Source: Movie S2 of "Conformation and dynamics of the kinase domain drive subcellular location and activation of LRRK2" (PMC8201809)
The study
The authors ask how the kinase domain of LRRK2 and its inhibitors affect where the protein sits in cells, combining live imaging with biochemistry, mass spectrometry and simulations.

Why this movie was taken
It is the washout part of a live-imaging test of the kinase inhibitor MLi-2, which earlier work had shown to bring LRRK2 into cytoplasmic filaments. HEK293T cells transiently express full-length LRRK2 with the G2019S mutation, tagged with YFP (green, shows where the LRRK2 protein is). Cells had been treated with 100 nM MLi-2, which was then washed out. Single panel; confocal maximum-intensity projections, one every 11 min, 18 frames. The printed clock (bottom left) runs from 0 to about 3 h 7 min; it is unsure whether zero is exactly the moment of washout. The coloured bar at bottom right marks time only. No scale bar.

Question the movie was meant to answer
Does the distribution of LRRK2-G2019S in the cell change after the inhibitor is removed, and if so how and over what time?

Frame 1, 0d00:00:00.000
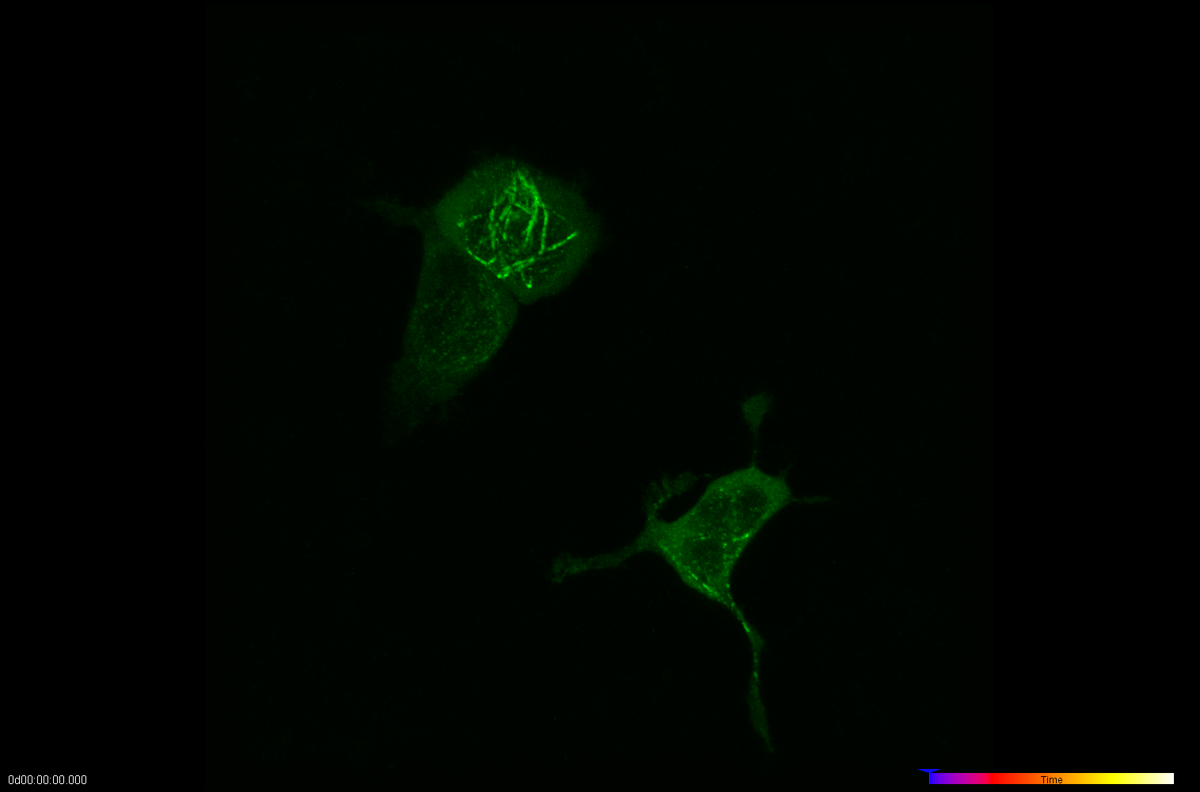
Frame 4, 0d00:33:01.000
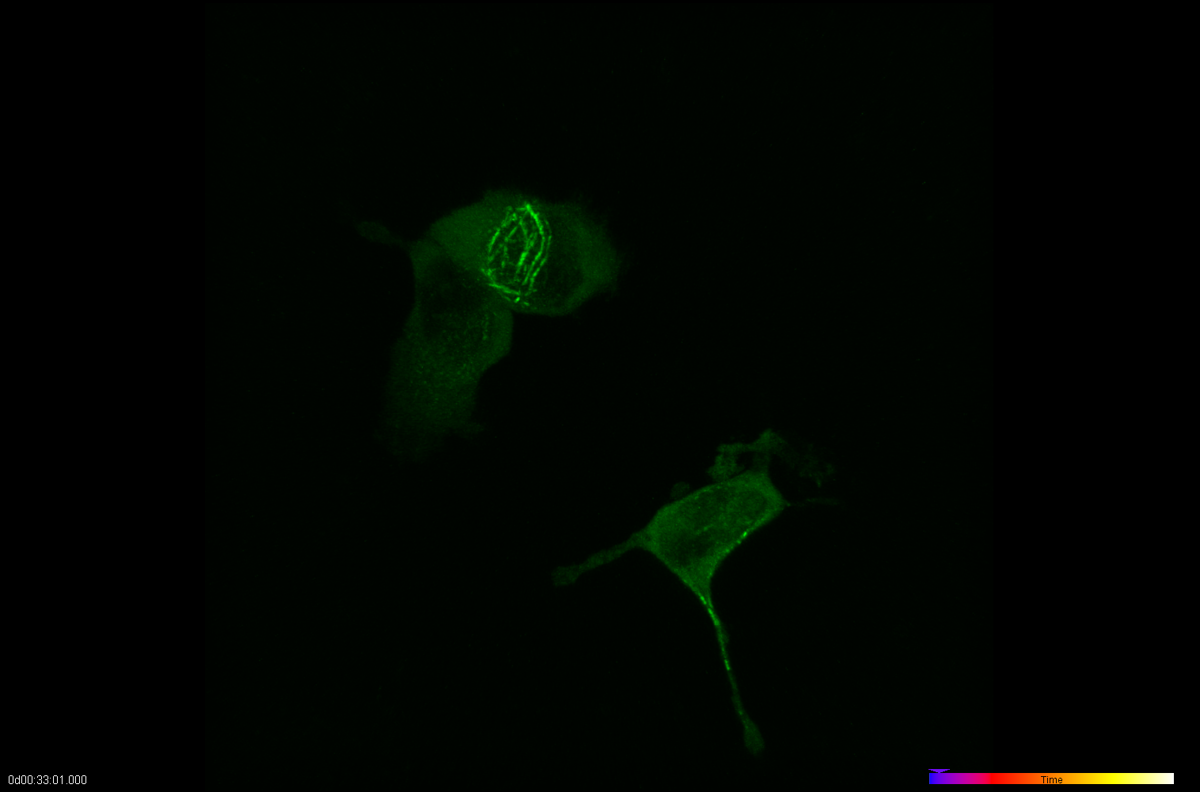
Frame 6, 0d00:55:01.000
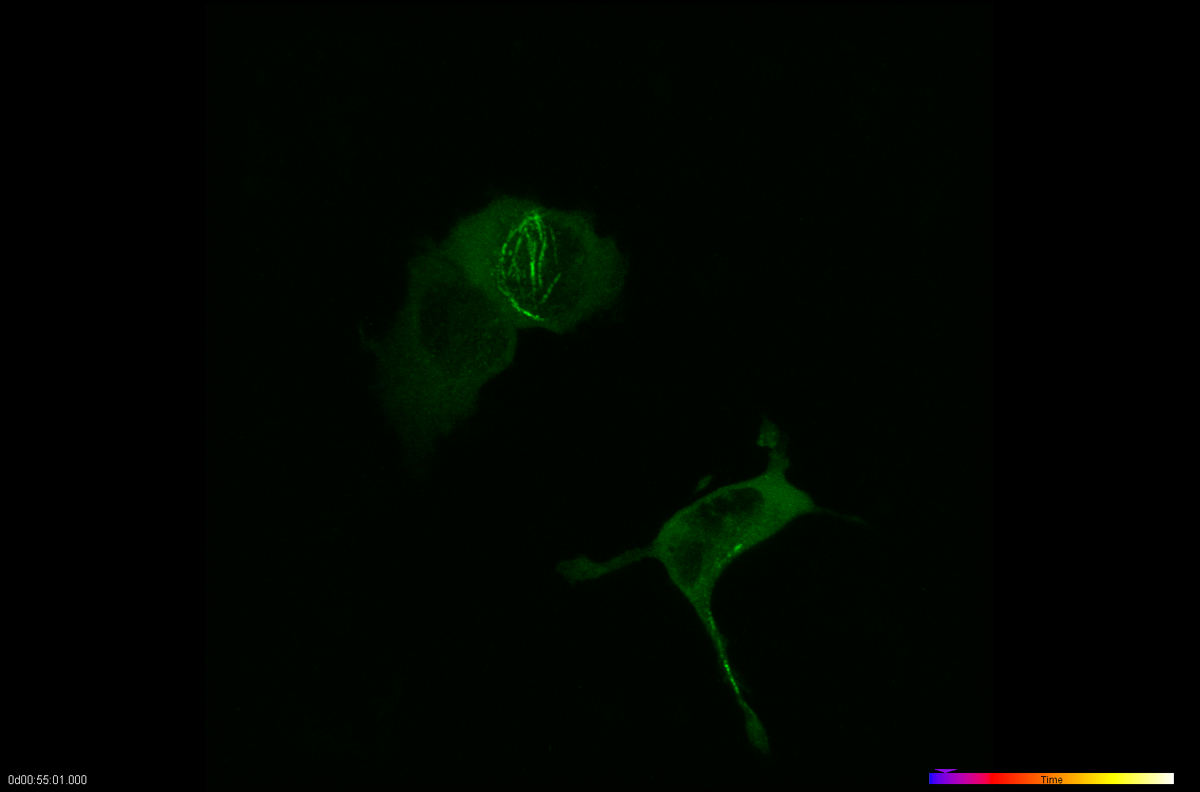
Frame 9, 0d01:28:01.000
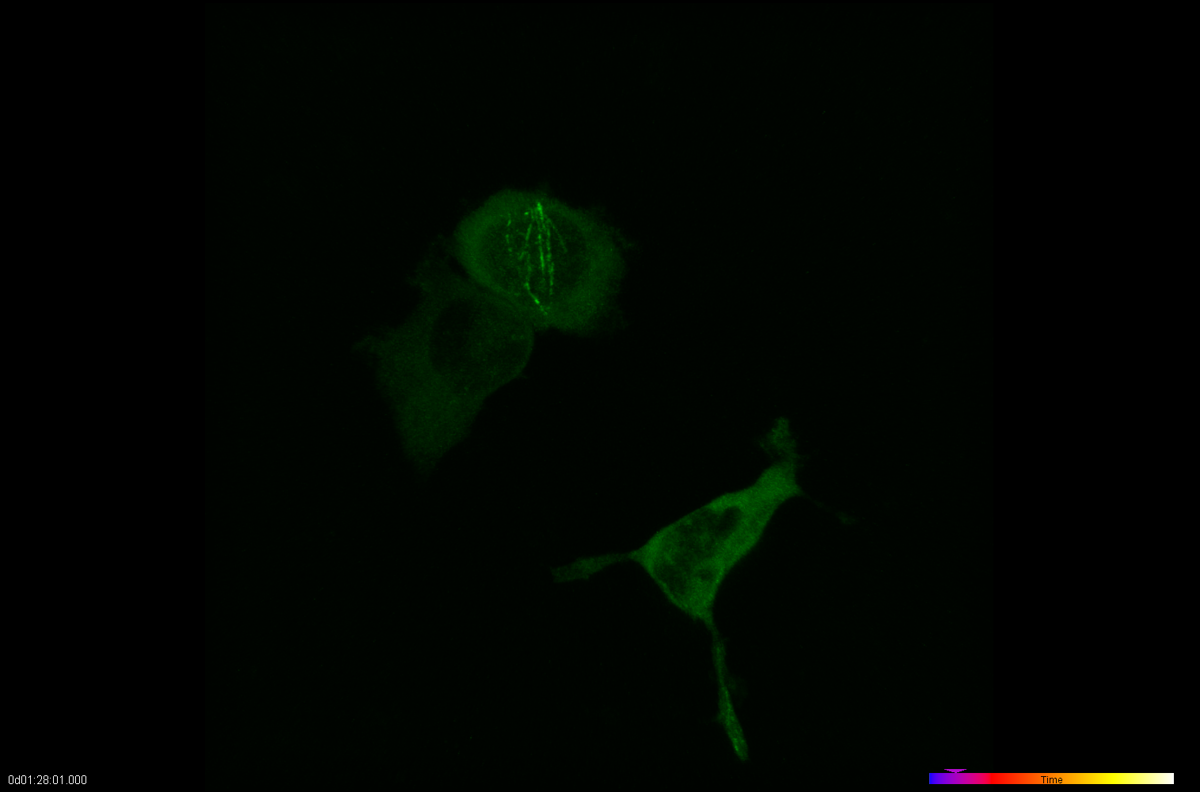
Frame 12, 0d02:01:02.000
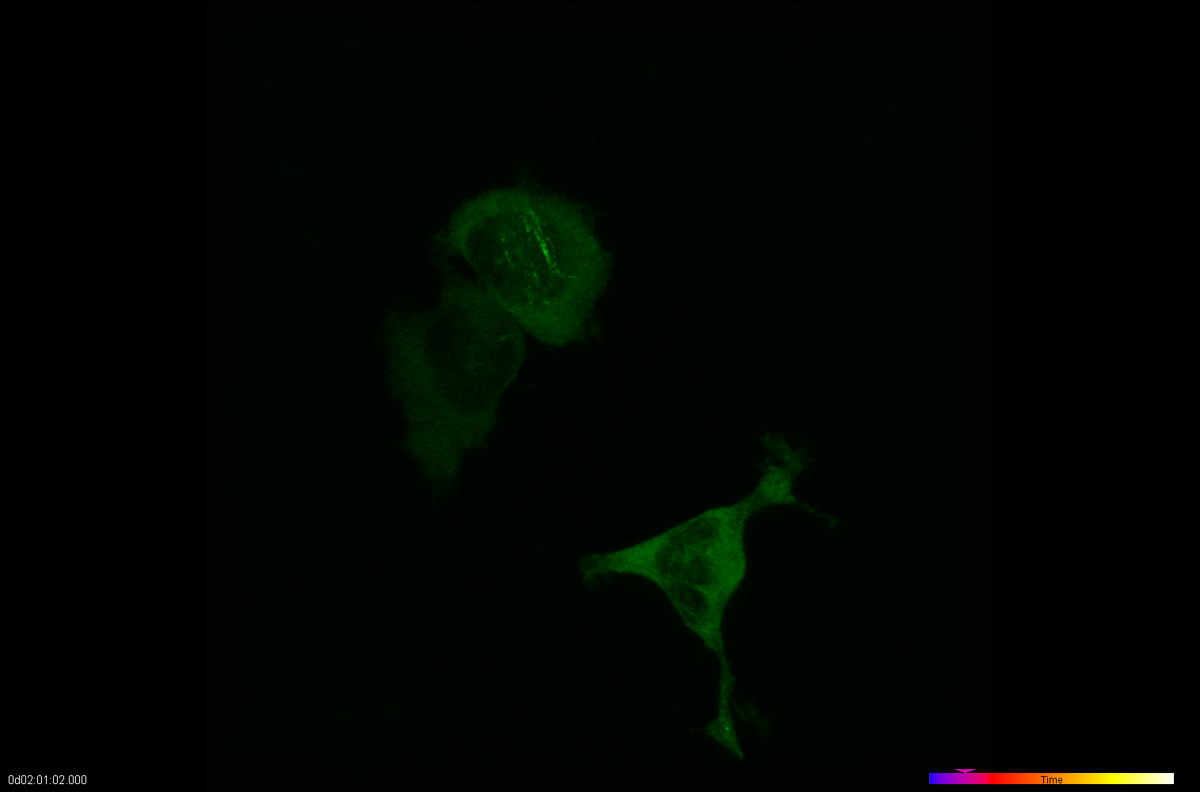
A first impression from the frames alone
LRRK2 segments travel outward along the process over more than an hour without early loss. Seen: bright segments lie farther out in successive frames from 0 to 77 min, reaching the swollen tip, while body puncta disappear and the process tip hardly moves. Notes report no signal loss for the first 55 min. Drug leaving the cell should affect a thin process at least as early as the body. Inference: this is very slow net transport, slower than usual motor cargo movement, and may reflect sliding or growth of a coated microtubule piece, or bulk flow in the process. The moving assembly appears protected from dissociation until it arrives.

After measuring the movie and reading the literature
LRRK2 filament slides outward along a cell process
In one cell, after an inhibitor was washed out, a bright LRRK2 filament moved about 20 micrometres along a thin arm of the cell over roughly 75 minutes and then faded at the end of the arm.

What is missing comes first. Microtubule sliding needs a tubulin marker, photoconversion, faster imaging and motor inhibition; none can be done with this single-channel, 11-minute file. The motion also does not repeat: 0 of 3 other movies, so 1 of 4 filament-bearing processes viewed. In the one comparable washout process (wild type, movie 4) specks drift inward as the process retracts.

The observation itself holds. In the spindly cell a bright LRRK2 filament at the lower body edge enters the long process and reaches its swollen tip at 77 min. Its centroid advances in every frame, from y 584 to 738. Two smaller segments ahead keep a spacing of 47-49 px over four frames; the filament's front keeps pace with the nearer one in 3 of 4 intervals, lagging in the first. Whole-profile shifts beat a scrambled null in 6 of 8 intervals; 5-6 and 7-8 do not. The tip moves only about 20 px and the body a few. Surface shape stays near zero shift in some intervals but moved outward in two, so interior flow is not excluded.

The best reading for this one process is a short coated microtubule bundle sliding outward (about 65%). Length is steady from frame 4 to 7 and both ends advance together. Against it, length and brightness changed in frames 1-3, so joining or growth may have contributed. Microtubule, motor and any link to washout are untested. Mean speed is about 0.3 um/min, with the pixel size inferred from Fig. 2B.

The first reader's "protected until it arrives" is not established. The main filament loses no signal for 66 min, but the leading speck fades steadily in transit, and thick filaments elsewhere last as long. Rising signal in the shaft as the body's falls suggests some export. Loss specifically at the tip fits 2 of 3 objects and fails for the third.

The source text describes only gradual return to cytosol. Fig. 2A shows start and end states of this cell, and the SI gives methods and legends. The nearest known result is bulk forward movement of microtubules in neurites (PMC5544698); backward array movement is also known (PMC9635824). What is left as new is a LRRK2 filament moving along a non-neuronal process, seen once; I found no print record.

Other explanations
1. Bulk flow of the process interior (about 12%): FOR, surface shape moved outward in 2 intervals (3 and 5). AGAINST, it stayed near zero in others and the tip barely moved. No inert marker, so not excluded.
2. Growth, or LRRK2 loss behind and gain ahead on a fixed track (about 13%): FOR, length and brightness rose at frame 3. AGAINST, A-B spacing is fixed and the trailing end advances with the leading end in frames 4-7. Needs photoconversion.
3. Unrelated objects at 11-min sampling (about 5%): AGAINST, 6 of 8 intervals beat a scrambled null. FOR, intervals 5-6 and 7-8 do not.
4. Stretching or drift of process or cell (about 4%): tip about 20 px and body a few px against about 150 px.
5. Ordinary fast cargo (about 1%): far too slow (fast transport 70-280 um/min as cited in PMC9635824), and an elongated filament.
Display scaling, saturation, bleaching or focus cannot make coordinated translation.

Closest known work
Nearest: PMC5544698 (opened, passages): microtubules in growing neurites advance in bulk at about 13-26 um/h, the same order as about 18 um/h here. Differs: neurons, and movement matches tip advance, whereas here the tip barely moves.
PMC9635824 (opened, passages): whole microtubule array slides in neurites at 0.53 um/min, also without tip movement. Differs: retrograde and neuronal; non-neuronal processes left as an open question.
PMC4739764 (opened, passages): kinesin-1 slides microtubules in fly neurons and S2-cell processes; candidate mechanism, no LRRK2.
PMC13405622 (opened, passages): MLi-2 bundles LRRK2-I2020T-coated microtubules in HEK cells; static.
PMC12238589, PMC6660771, PMC7560525 (opened, passages): LRRK2-microtubule association or filament formation; no filament movement in the passages returned.
PMC8201809 (source): same movie, reports dissociation only.
LEFT AS NEW: outward movement of a LRRK2 filament in one HEK293T process. My searches found no such report; they cover only openly licensed titles and abstracts.

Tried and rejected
Tip, body and surface-shape motion as the sole source of the shift: too small or not in step, except that surface shape moved outward in intervals 3 and 5. Alternative shifts for interval 5-6 (-30, +12): peak pattern, train length and brightness favour +34, but that interval is not significant alone. Constant length and brightness of the train over the whole run: rejected for frames 1-3. Special protection in the process: not established. Same motion in movies 1, 3 and 4: not found; movie 4 correlation is noisy (mostly r 0.4-0.8; interval 1 gave an unreliable outward value, -46 at r 0.45) and mostly inward from frame 3 on; movie 1 kymograph is dominated by thickening. Literature on LRRK2 filament motility: nothing found.

